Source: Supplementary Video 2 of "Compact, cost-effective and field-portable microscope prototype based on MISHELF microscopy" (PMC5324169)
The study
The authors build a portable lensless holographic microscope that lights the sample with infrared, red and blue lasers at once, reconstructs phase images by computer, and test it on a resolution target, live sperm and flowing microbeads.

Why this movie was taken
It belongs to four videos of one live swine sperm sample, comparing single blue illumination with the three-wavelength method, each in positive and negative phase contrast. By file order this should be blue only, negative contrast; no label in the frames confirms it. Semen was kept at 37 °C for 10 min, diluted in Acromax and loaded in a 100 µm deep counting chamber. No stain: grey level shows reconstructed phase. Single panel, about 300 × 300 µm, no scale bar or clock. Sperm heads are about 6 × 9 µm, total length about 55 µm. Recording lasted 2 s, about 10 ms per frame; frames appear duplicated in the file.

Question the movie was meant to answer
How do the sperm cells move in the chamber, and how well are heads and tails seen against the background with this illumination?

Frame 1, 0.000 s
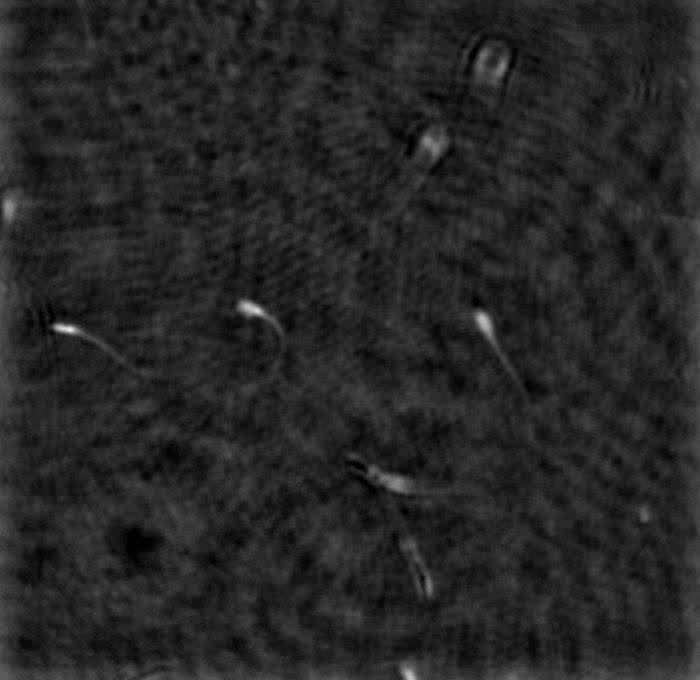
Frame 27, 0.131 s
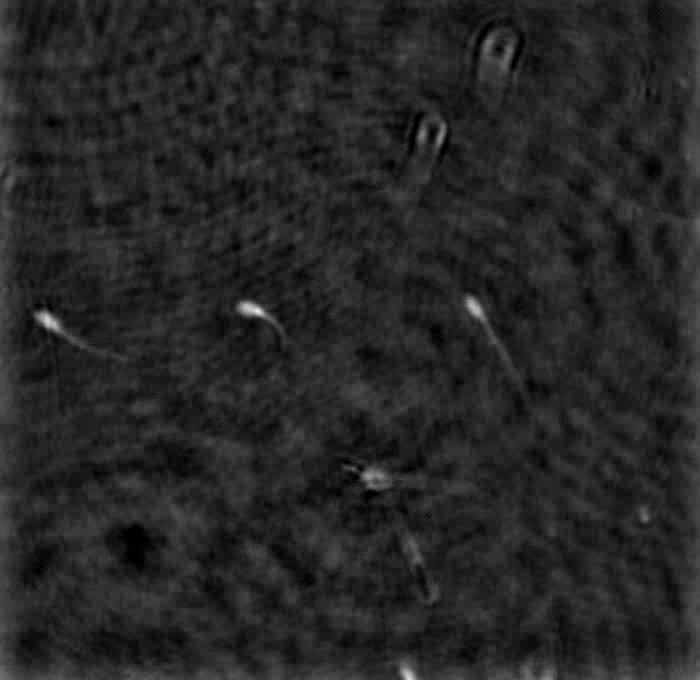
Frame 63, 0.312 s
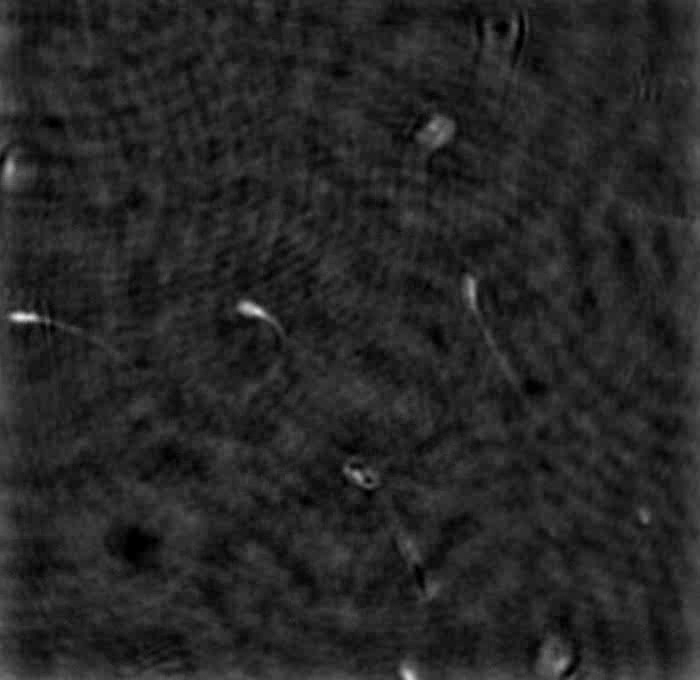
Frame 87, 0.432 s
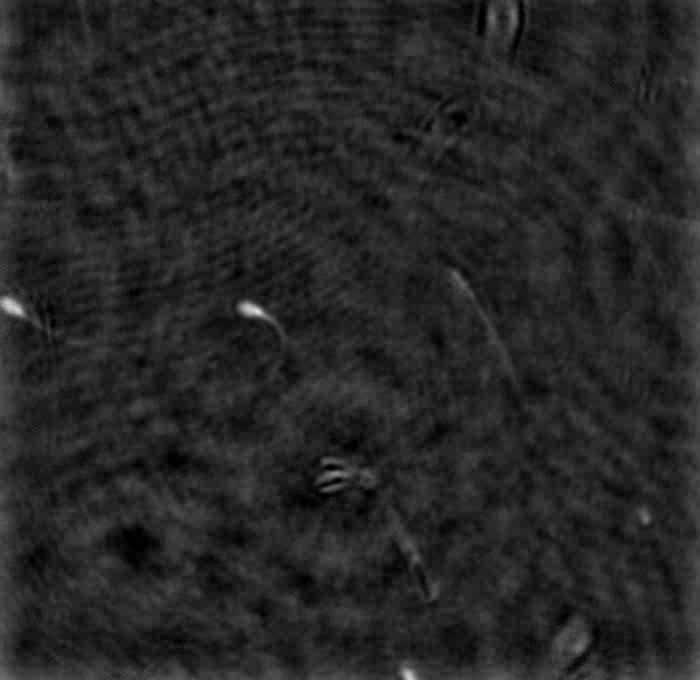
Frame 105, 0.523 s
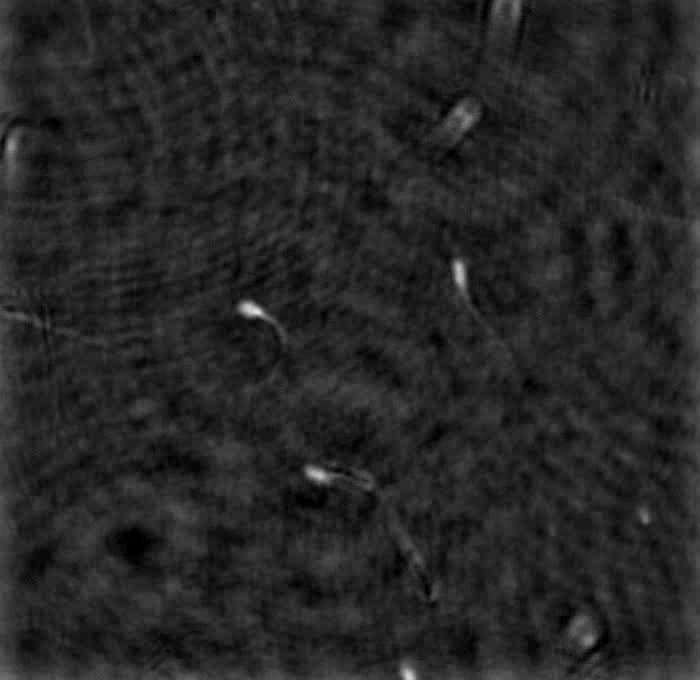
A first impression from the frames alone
All traceable swimmers share a heading component toward the top of the field, across different depths. Seen: about ten moving bodies can be followed: the left, right and lower sharp swimmers, two blurred cells near the top, the blurred cell on the left edge, the blurred cell that crosses the lower-right corner, the late lower-edge and right-edge entrants, and an intermittent fringe patch. Headings range from left to up-right, and none has a clear downward component, although the lower-edge and lower swimmers rise only slightly. If headings were random and independent, ten would all fall within some half-plane about 2% of the time (10/2^9). Known: mammalian sperm orient upstream in shear flow near walls (rheotaxis), and a residual flow after filling a chamber is plausible. The hooked, non-swimming cell shifts about 2 µm the opposite way (down and right) in 2 s, which would fit a very weak flow but is also within possible stage drift. Chance, tilt of the chamber or shared entry from one side remain possible.

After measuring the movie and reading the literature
Ten pig sperm happen to head one way
In a two-second clip of live boar sperm, all ten moving bodies that could be followed have at least a small component of motion toward the top of the picture, but ten in one recording cannot rule out chance, and nothing measured shows a fluid flow strong enough to steer them.

The tests that would decide the cause cannot be run here: there is no second sperm field, no rest period, no tracer bead in the same chamber and no rotation. What follows is a description of ten movers in one 2 s clip.

The first reader said that all traceable sperm share an upward component. That holds for 10 of 10: nine clear cells and one faint fringe patch, probably a strongly defocused swimmer. The clear cells move at 29 to 87 µm/s, and in the two cleanest the tail trails within 9° of the path, so they swim and are not carried. The same tracks appear in all four reconstructions. A scan for missed movers found no bright cell going down, though it could not see faint or edge cells.

The bias is broad. Headings run from 11° to 165°, and three cells are nearly horizontal. The mean resultant length is 0.63 with p=0.014 for ten, and 0.72 with p=0.010 for eight without the two weakest. These values are post hoc and overstate the evidence.

Matching coloured trajectories in Video 5 to image tracks gives plotted heights from about 27 to 72 µm. The cells are not one layer at one glass wall, where steering by flow is best established.

Is there a flow to swim against? The hooked, non-swimming cell creeps 1.4 µm, mostly downward, in about 1.75 s, against the mean heading. A dot and a background spot creep the same way by roughly half to two thirds as much, so much of this may be the chamber slipping relative to the sensor. If it were all flow, wall shear would be about 0.03 per second. Published work tested 0.2 to 9 per second or tens of µm/s. Ongoing rheotaxis is not supported, but the hooked cell might be stuck to glass. Orientation left from filling cannot be excluded; the passages read say nothing about loading direction or rest time.

The paper plots the trajectories but does not discuss headings. The nearest opened work is mammalian rheotaxis near walls. Bull sperm in ordinary medium without flow swim in random directions, which is the fair null.

I judge chance most likely, at about 55%; filling memory about 25%; an untestable cohort or gradient about 12%. "Not real" in the novelty field means that no common cause is established; the tracks are real. A split of heading with depth rests on nine cells and a cut chosen afterwards, and the rank correlation does not support it.

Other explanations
1) Orientation left from chamber filling or a stopped flow (about 25%). For: upstream orientation of human and bull sperm in shear is established (PMC4031982), and the hooked cell creeps opposite to the mean heading. Against: no record found of loading direction or rest time; that work concerns cells near walls, whereas these span plotted heights of about 27 to 72 µm.

2) Ongoing rheotaxis (about 5%). Against: the hooked cell, plotted near mid-depth, moves only about 0.8 µm/s, and the dot and background spot move the same way by roughly half to two thirds as much, so much of it may be chamber creep relative to the sensor. If all of it were plane Poiseuille flow, wall shear would be about 4 x 0.8/100 = 0.03 per s, below the 0.2 per s lower end tested in PMC4031982; the flow is far below the 27 to 101 µm/s cited in PMC4804285. Caveats: the hooked cell may be stuck to glass, so no proven tracer exists, and such low shear was not tested there.

3) A travelling cohort, entry from one side, or a thermal, chemical or light gradient (about 12%). No test available.

4) Passive advection of all cells (under 2%): 29 to 87 µm/s in different directions while the hooked cell is nearly still.

5) Artefact or splice (under 1%): same tracks in all four reconstructions.

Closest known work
Nearest opened: PMC4031982 (passages): human and bull sperm swim upstream with a chirality-driven sideways component near walls at 0.2 to 9 per s. Here the species, depth and absence of a measured flow differ. What is left as new is only an unexplained half-plane bias in 10 movers of one clip.
PMC5324169 (source; passages and figures): same cells, trajectories plotted, no heading statistics.
PMC4804285 (passages): human sperm rheotaxis at about 90 µm/s flow; here drift is under 1 µm/s.
PMC5466690 (passages): bull sperm in standard medium, in a chamber built to avoid flow, swim in random directions, and align within clusters in viscoelastic fluid. Supports the random null.
PMC9918952 (passages): MISHELF review with 3D sperm motility; no heading bias in the passages read.
PMC6237856, PMC8387022, PMC7351478: abstract openings only, not opened.

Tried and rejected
- Videos 1, 3, 4 as replicates: rejected, same recording.
- Beads as a flow control: rejected, separate sample.
- Pinned-cell drift: unusable, its shape changes and registration is unstable.
- First dot centroids were mis-located; redone in a check on Video 1 and 2 only, since the two multi-wavelength videos locked onto another spot.
- First depths for the right-edge and bottom entrants mixed colours; corrected with tighter boxes.
- Tail offsets for the right-edge cell, and early ones for the lower and top B cells, are contaminated.
- Matched-velocity scan for missed downward movers found none that stands out, but is blind to faint or edge cells.
- Searches for heading bias in counting chambers found nothing close.

